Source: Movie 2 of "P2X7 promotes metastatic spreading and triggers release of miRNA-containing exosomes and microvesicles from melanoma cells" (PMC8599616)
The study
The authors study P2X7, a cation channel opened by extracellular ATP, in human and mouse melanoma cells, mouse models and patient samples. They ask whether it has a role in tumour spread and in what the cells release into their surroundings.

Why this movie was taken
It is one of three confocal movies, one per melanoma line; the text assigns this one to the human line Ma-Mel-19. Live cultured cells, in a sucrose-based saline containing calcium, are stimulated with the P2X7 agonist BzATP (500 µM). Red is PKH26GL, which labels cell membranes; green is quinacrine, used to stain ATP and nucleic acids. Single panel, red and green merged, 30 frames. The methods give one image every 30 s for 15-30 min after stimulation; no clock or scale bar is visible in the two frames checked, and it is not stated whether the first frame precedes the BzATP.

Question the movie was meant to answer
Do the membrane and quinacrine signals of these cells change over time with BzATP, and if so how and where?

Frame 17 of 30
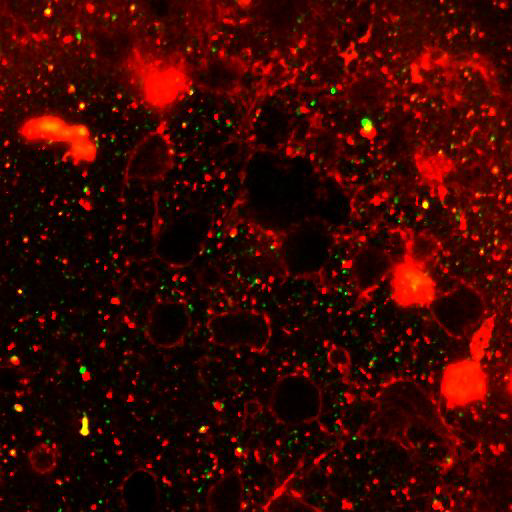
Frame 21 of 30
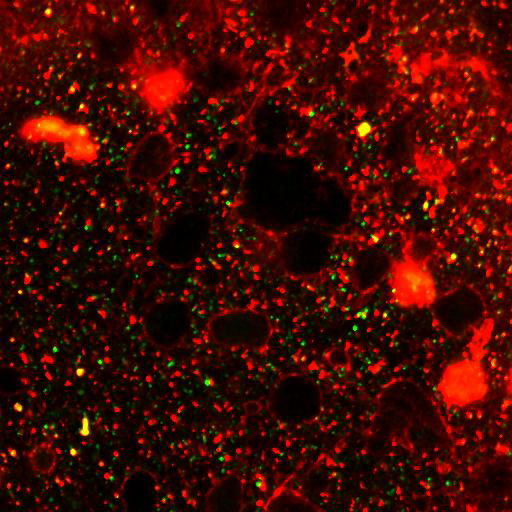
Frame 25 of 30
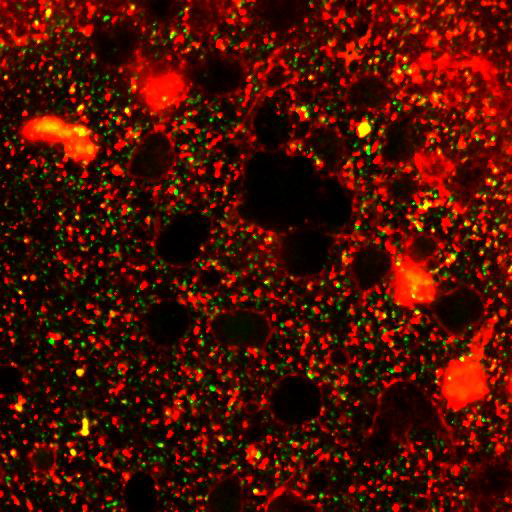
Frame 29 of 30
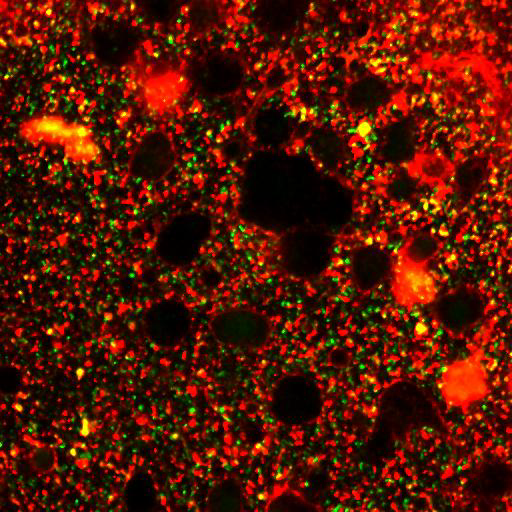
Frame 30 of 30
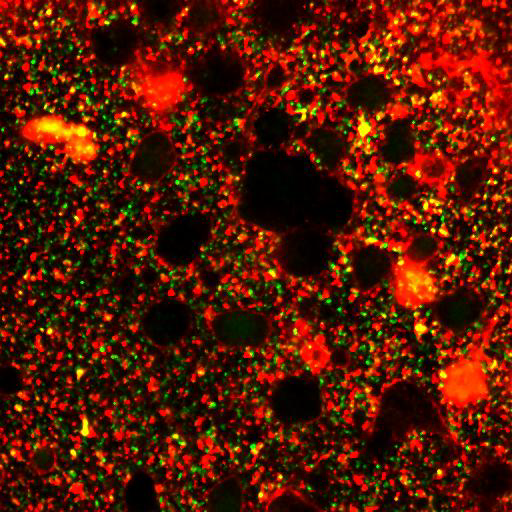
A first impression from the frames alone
Only some cells regain a smooth quinacrine signal, and in the clearest one this begins as it changes from rectangular to oval. Seen: all cells are nearly dark by frames 15-17. From about frame 19 the oval cell regains an even, grain-free quinacrine signal that strengthens to the end. The cell beside the dense mass follows clearly by frames 28-30, while similarly surrounded neighbours stay black. The oval cell loses its flat sides and corner over the same frames, so a mechanical change and dye return may coincide. Established: quinacrine is a weak base that accumulates in acidic vesicles and can bind nucleic acid. Inference: the signal may mark a staggered, cell-by-cell second step, such as delayed large-pore opening or membrane failure that lets free dye reach nucleic acid. The dark cells would then be either still tight or already emptied. A return without granules suggests that acidic stores stay disabled.

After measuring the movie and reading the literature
Emptied melanoma cells: some regain quinacrine glow
In one movie, after the P2X7 agonist drains the green dye quinacrine from the cells, 10 of 21 measured cell regions slowly regain a faint smooth glow on one roughly shared time course while 9 stay dark; the cause of this split is untested and could be focal height.

What cannot be tested comes first: this is one optical plane, with no DNA marker, membrane-integrity dye, antagonist or vehicle movie. Neither the cause of the split nor its dependence on P2X7 is shown.

What is seen: within a few frames of BzATP the granular quinacrine of Ma-Mel-19 cells disappears. Later, 10 of 21 measured regions regain a smooth signal, 2 are intermediate and 9 stay dark. The oval cell climbs from 1.6 at frame 18 to 26.0 at frame 30; the cell beside the mass and the angular cell reach about 13; lower round and narrow stay below 2. The oval and lower round cells lie in equally bright particle fields, and a central peak is present in 9 of 10 recovering regions and 0 of 9 dark ones. Particle glow is therefore not the main source in the clearest cells. It probably adds to weak ones: recovering regions sit in brighter surroundings (p = 0.001), and brightness correlates with surrounding green and interior red (rho 0.61 and 0.64).

Three parts of the account change. This is a second return: a smooth glow at frames 4-8 was equally strong in regions that later stay dark (p = 0.49). It is not clearly staggered: all ten curves follow nearly one time course, half-rise at frames 26.5-27.7, with a modest spread in onset. The oval cell does round, but gradually from before the return; in the five cells traced, shape change occurs with and without dye return.

In the other movies, 9 of 9 measured intact Sk-Mel-28 cells and 5 of 6 B16-F10 nuclei lose and regain signal. Loss and smooth return thus repeat in 2 of 2 movies; the bright/dark split in 0 of 2.

The likeliest reading, inferred, is known dye chemistry: quinacrine freed from acidic stores binds weakly to nucleic acid. Blocking the proton pump gives nuclear staining in some cells, and P2X7 stimulation moves another dye from vesicles to nuclei in macrophages. Since dark cells had the same first glow, this does not explain the split; focal height is an equal candidate, and black-level clipping sharpens the contrast. Delayed pore opening is not needed for a permeant dye, though not excluded.

The source text discusses only vesicles. Fig. 5B stops at 10 min, before the return shows; 5A and 5C display late green cells without comment. Fig. 6 and Supplementary Figs 1-2 concern vesicles only. What is left as new is the time course with this agonist and a one-movie split. A z-stack with an impermeant DNA dye and an antagonist would decide it.

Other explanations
1. Focal height or slow z drift. FOR: the plane or geometry changes at f2-3; outlines of several cells grow; the red edge of two dark cells broadens. AGAINST: growth occurs in both dark and recovering cells (angular recovers while growing 2.6-fold), so it does not sort them; a dead clump brightens in parallel. About 50% as main cause of the split. Untestable here.

2. Out-of-plane particle glow. FOR: rho 0.61 with surroundings, recovering regions sit in brighter fields (p = 0.001), curves track whole-field green. AGAINST: matched oval and lower round pair (26.0 vs 1.4); central peak in 9 of 10 recovering, 0 of 9 dark. About 5% as main source in the oval and mass cells, about 25% in weak cells, more likely in c398.

3. Staggered large-pore opening or membrane failure. FOR: population ethidium uptake in this line (Fig. 2F); slight spread of onsets, and cells do differ. AGAINST: one roughly shared time course in 10 of 10; quinacrine is membrane-permeant (established). No integrity probe, so not excluded: about 15%.

4. Shape change drives the return. FOR: the oval rounds over the same frames. AGAINST: gradual from before the return; two dark cells change more; one recovering cell hardly changes. About 5%; only 5 cells traced.

5. Gain or bleed-through. AGAINST: settled particles, falling interior red. Below 5%. Black-level clipping (background 0) does exaggerate the on/off look.

6. pH effect of the BzATP salt. From memory; searches 19 and 24 found no paper. Untestable here.

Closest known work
Nearest: PMC4614855 (opened). Quinacrine concentrates in acidic vacuoles; bafilomycin releases most preloaded dye; some nuclear staining appears in HEK 293a cells when acid trapping is blocked, attributed to low-affinity DNA binding. Same: granules lost, smooth nuclear-type stain. Left as new: the P2X7 agonist, melanoma, the loss-rise-fall-rise time course, and the bright/dark split (one movie).
PMC8863609 (opened): ATP moves endocytosed YO-PRO-1 from vesicles to nuclei in macrophages within 10 min. Same: vesicle-to-nucleus dye shift. Differs: other dye, cell and dose (5 mM ATP); no two-phase return in the passages read.
PMC7673375 (opened): P2X7 dye uptake; passages returned had nothing on cell-to-cell delay.
PMC12087298 (opened): PKH26 particles can mimic vesicles; bears on the red grains, not the cell glow.
PMC8599616: source.
Not opened: PMC4750035, PMC8508626, PMC10459729.

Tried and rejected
Automatic outlines failed for the oval before f21 and the narrow cell; the oval was retraced with an elliptical prior, the narrow cell dropped. Bounding-box fill (0.82 to 0.79) barely changed and did not show the rounding. Predictors of f30 brightness that failed: f1 brightness (rho 0.32, p 0.15), first return (rho 0.42, p 0.06; group test p 0.49), x position (rho 0.37, p 0.10). Interior red did correlate (rho 0.64, p 0.002), as surrounding green did: this counts against a purely cell-intrinsic split. In a check the Movie 1 dip values near zero come from the f29 glitch and were not used; a check values were. Gain change rejected. No usable paper on BzATP salt alkalinisation.

